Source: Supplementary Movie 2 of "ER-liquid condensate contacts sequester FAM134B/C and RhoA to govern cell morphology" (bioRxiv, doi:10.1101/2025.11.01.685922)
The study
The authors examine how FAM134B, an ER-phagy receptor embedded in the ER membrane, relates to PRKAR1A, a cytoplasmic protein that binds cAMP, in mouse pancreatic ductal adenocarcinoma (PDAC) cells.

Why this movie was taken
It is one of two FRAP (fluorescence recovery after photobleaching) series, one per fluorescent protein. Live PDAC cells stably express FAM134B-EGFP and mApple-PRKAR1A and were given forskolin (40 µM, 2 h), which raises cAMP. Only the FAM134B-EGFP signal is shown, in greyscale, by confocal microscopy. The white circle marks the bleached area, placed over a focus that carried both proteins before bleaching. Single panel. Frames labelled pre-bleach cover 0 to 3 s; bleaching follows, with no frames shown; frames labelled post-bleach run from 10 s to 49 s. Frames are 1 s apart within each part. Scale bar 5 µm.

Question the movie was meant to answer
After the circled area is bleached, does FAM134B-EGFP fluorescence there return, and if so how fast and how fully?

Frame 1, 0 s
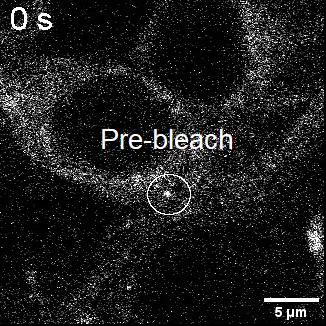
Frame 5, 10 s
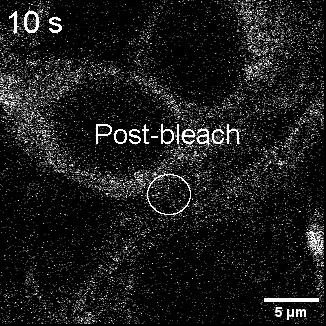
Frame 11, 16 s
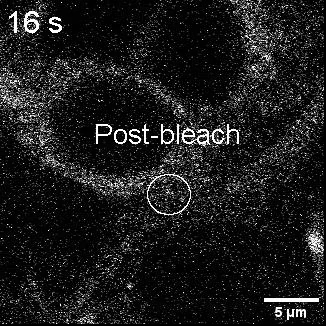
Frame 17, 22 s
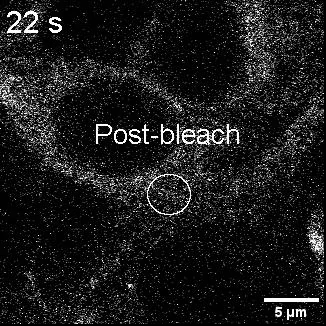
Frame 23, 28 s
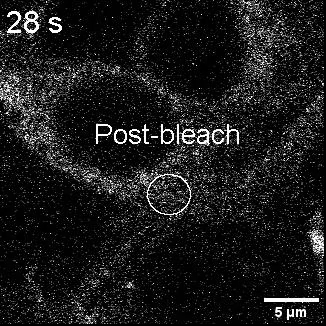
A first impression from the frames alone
FAM134B in the plain ER refills within tens of seconds, while the focus at its original position does not. Frames: the compact focus is present at 0 to 3 s and gone at 10 s. Diffuse signal in the circle climbs from about half to about three quarters of its earlier level by 16 s, and to near its earlier level by 28 to 40 s. The original position never rises above ER grain for long. Established: ER membrane proteins diffuse through continuous membrane in seconds, and FAM134B can self-associate through its reticulon-homology domain. Inference: one receptor may exist in a freely mobile pool and a held, clustered pool in the same small piece of ER. According to the notes, PRKAR1A was bright again in place by 16 s in the companion movie. A slowly exchanging membrane receptor paired with a quickly exchanging cytoplasmic partner would then be possible, though these are separate recordings. The focus may also have left the plane.

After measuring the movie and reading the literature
Bleached FAM134B focus stays dark while ER refills
In one bleached spot of one cell, the ER-turnover receptor FAM134B returned to the ordinary ER membrane within tens of seconds while its bright cluster did not return at or near its place, a contrast the source paper already plots for many spots; this movie alone cannot show that the cluster was still there.

What cannot be tested comes first. FAM134B, an ER-membrane receptor, and PRKAR1A, its cytoplasmic partner, were bleached and followed in separate recordings, so nothing in this movie shows that the FAM134B cluster was still in place after bleaching. The count is one focus in one cell.

Within that limit the observation holds. The focus stands 140 units above its surroundings before bleaching and 11 from 28 s onwards. Allowing it to drift by up to 0.9 µm does not bring it back, and its tracked contrast is no higher than at random ER sites. Plain ER in the same circle recovers from 0.52 to 0.90 of its starting level by 28-33 s. By 22-33 s the plain ER has regained about 70% of what it lost, the focus about 8%. The lower half of the circle, away from the bright perinuclear ER, also refills.

Several measurements cut the other way. Perinuclear ER moves into the upper left late on, the lower left falls back to 0.73, and ER just outside the lower right stays dim, so late recovery is partly movement. A dimmer spot forms about 1.2 µm away and reaches 30% of the old contrast; having been searched for, it is not exceptional. In the companion PRKAR1A movie a fixed measuring point loses its focus after 40 s merely because that focus drifts half a micrometre. Tracked, it is found in every window, which shows that the tracked test can find a returning focus.

The best explanation is a mobile pool in continuous ER and a poorly exchanging pool at the focus. Its weight comes from the paper rather than this movie: Figure 4D shows 21 bleached foci staying near 0.78 and 16 no-focus areas returning to about 1.0, and the text calls clustered FAM134B immobilised. Figure 4C matches this very recording, and Figure 8 draws the model. Why the focus does not refill is untested here: self-clustering, PRKAR1A binding, or membrane already cut off from the ER would look alike.

The pairing of a slow receptor with a fluid partner is therefore the paper's own result. Other precedents are slow collagen puncta on the FAM134B route, yeast Atg40 assemblies and fast RIα puncta.

What remains is a caution. The focus gives only about 13% of the circle's signal, so circle-wide averages report mostly plain ER. Following the unbleached partner would settle whether this focus was held, moved or lost. Verdict: real, ordinary, already reported.

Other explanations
The first three may overlap. 1. Focus moved more than 0.9 µm in plane and partly refilled at (180,197): about 20%. For: the spot strengthens 18 to 42 and local ER also shifts rightwards. Against: no path in the kymograph, not exceptional after selection, and Movie 1's focus drifts only about 0.5 µm in 37 s. 2. Focus left the focal plane or dispersed: about 25%, untestable without the second channel. 3. The focus is membrane cut off from the ER (for example in an autophagosome or lysosome), so lack of refill says nothing of mobility within it: about 25% as the cause of no recovery; condensates contain lysosomes in the paper's EM, and some mRFP foci lack EGFP. 4. Apparent refill is only ER moving in: unlikely at 10-33 s, since the lower half refills too, though it contributes late. 5. Noise or display: rejected for the loss and the ER refill.

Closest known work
Nearest: the source preprint 10.1101/2025.11.01.685922 (opened): same movie, same contrast, more foci. Left as new: only that both behaviours occur inside one circle, plus the untracked late spot; both are details. PMC8486381 (opened, passages): collagen puncta, a FAM134B-route cargo, recover about 60% against 90% in the ER network; cargo rather than receptor, in FAM134B-depleted cells. PMC7335187 (opened, passages): yeast Atg40; ER luminal marker at Atg40-chimera sites refills at once, tetrameric Atg8 exchanges swiftly, an Atg40 fragment in droplets recovers about 36% in 200 s in vitro; other organism and partner. PMC12289088 (opened, passages): cAMP-induced RIα puncta recover, half-time 4.6 s; supports the PRKAR1A side only. PMC10247366 (opened, passages): ubiquitin-driven FAM134B clusters, slower diffusion in simulation, no FRAP found. PMC6542808 and PMC10247384 (searched inside): clustering, no matching FRAP; the former cites Shibata 2008 on immobile reticulon oligomers (not opened). PMC9758202 (opened, passages): classical FRAP cannot tell a condensate from clustered binding sites.

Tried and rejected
Small movement as the reason for the lost focus: tracking within 3, 6 and 10 px does not recover it. Imaging loss and duplicate frames. Whole-series exponential fit unconstrained, replaced by a fit to 33 s; the upper-left quadrant fit also failed. Late spot as a proven moved focus: fails look-elsewhere. Small unbleached spot near (129,308) too weak as a control, and one Movie 1 neighbour track caught on the text overlay. Correlation shifts of the ER sheet unstable.

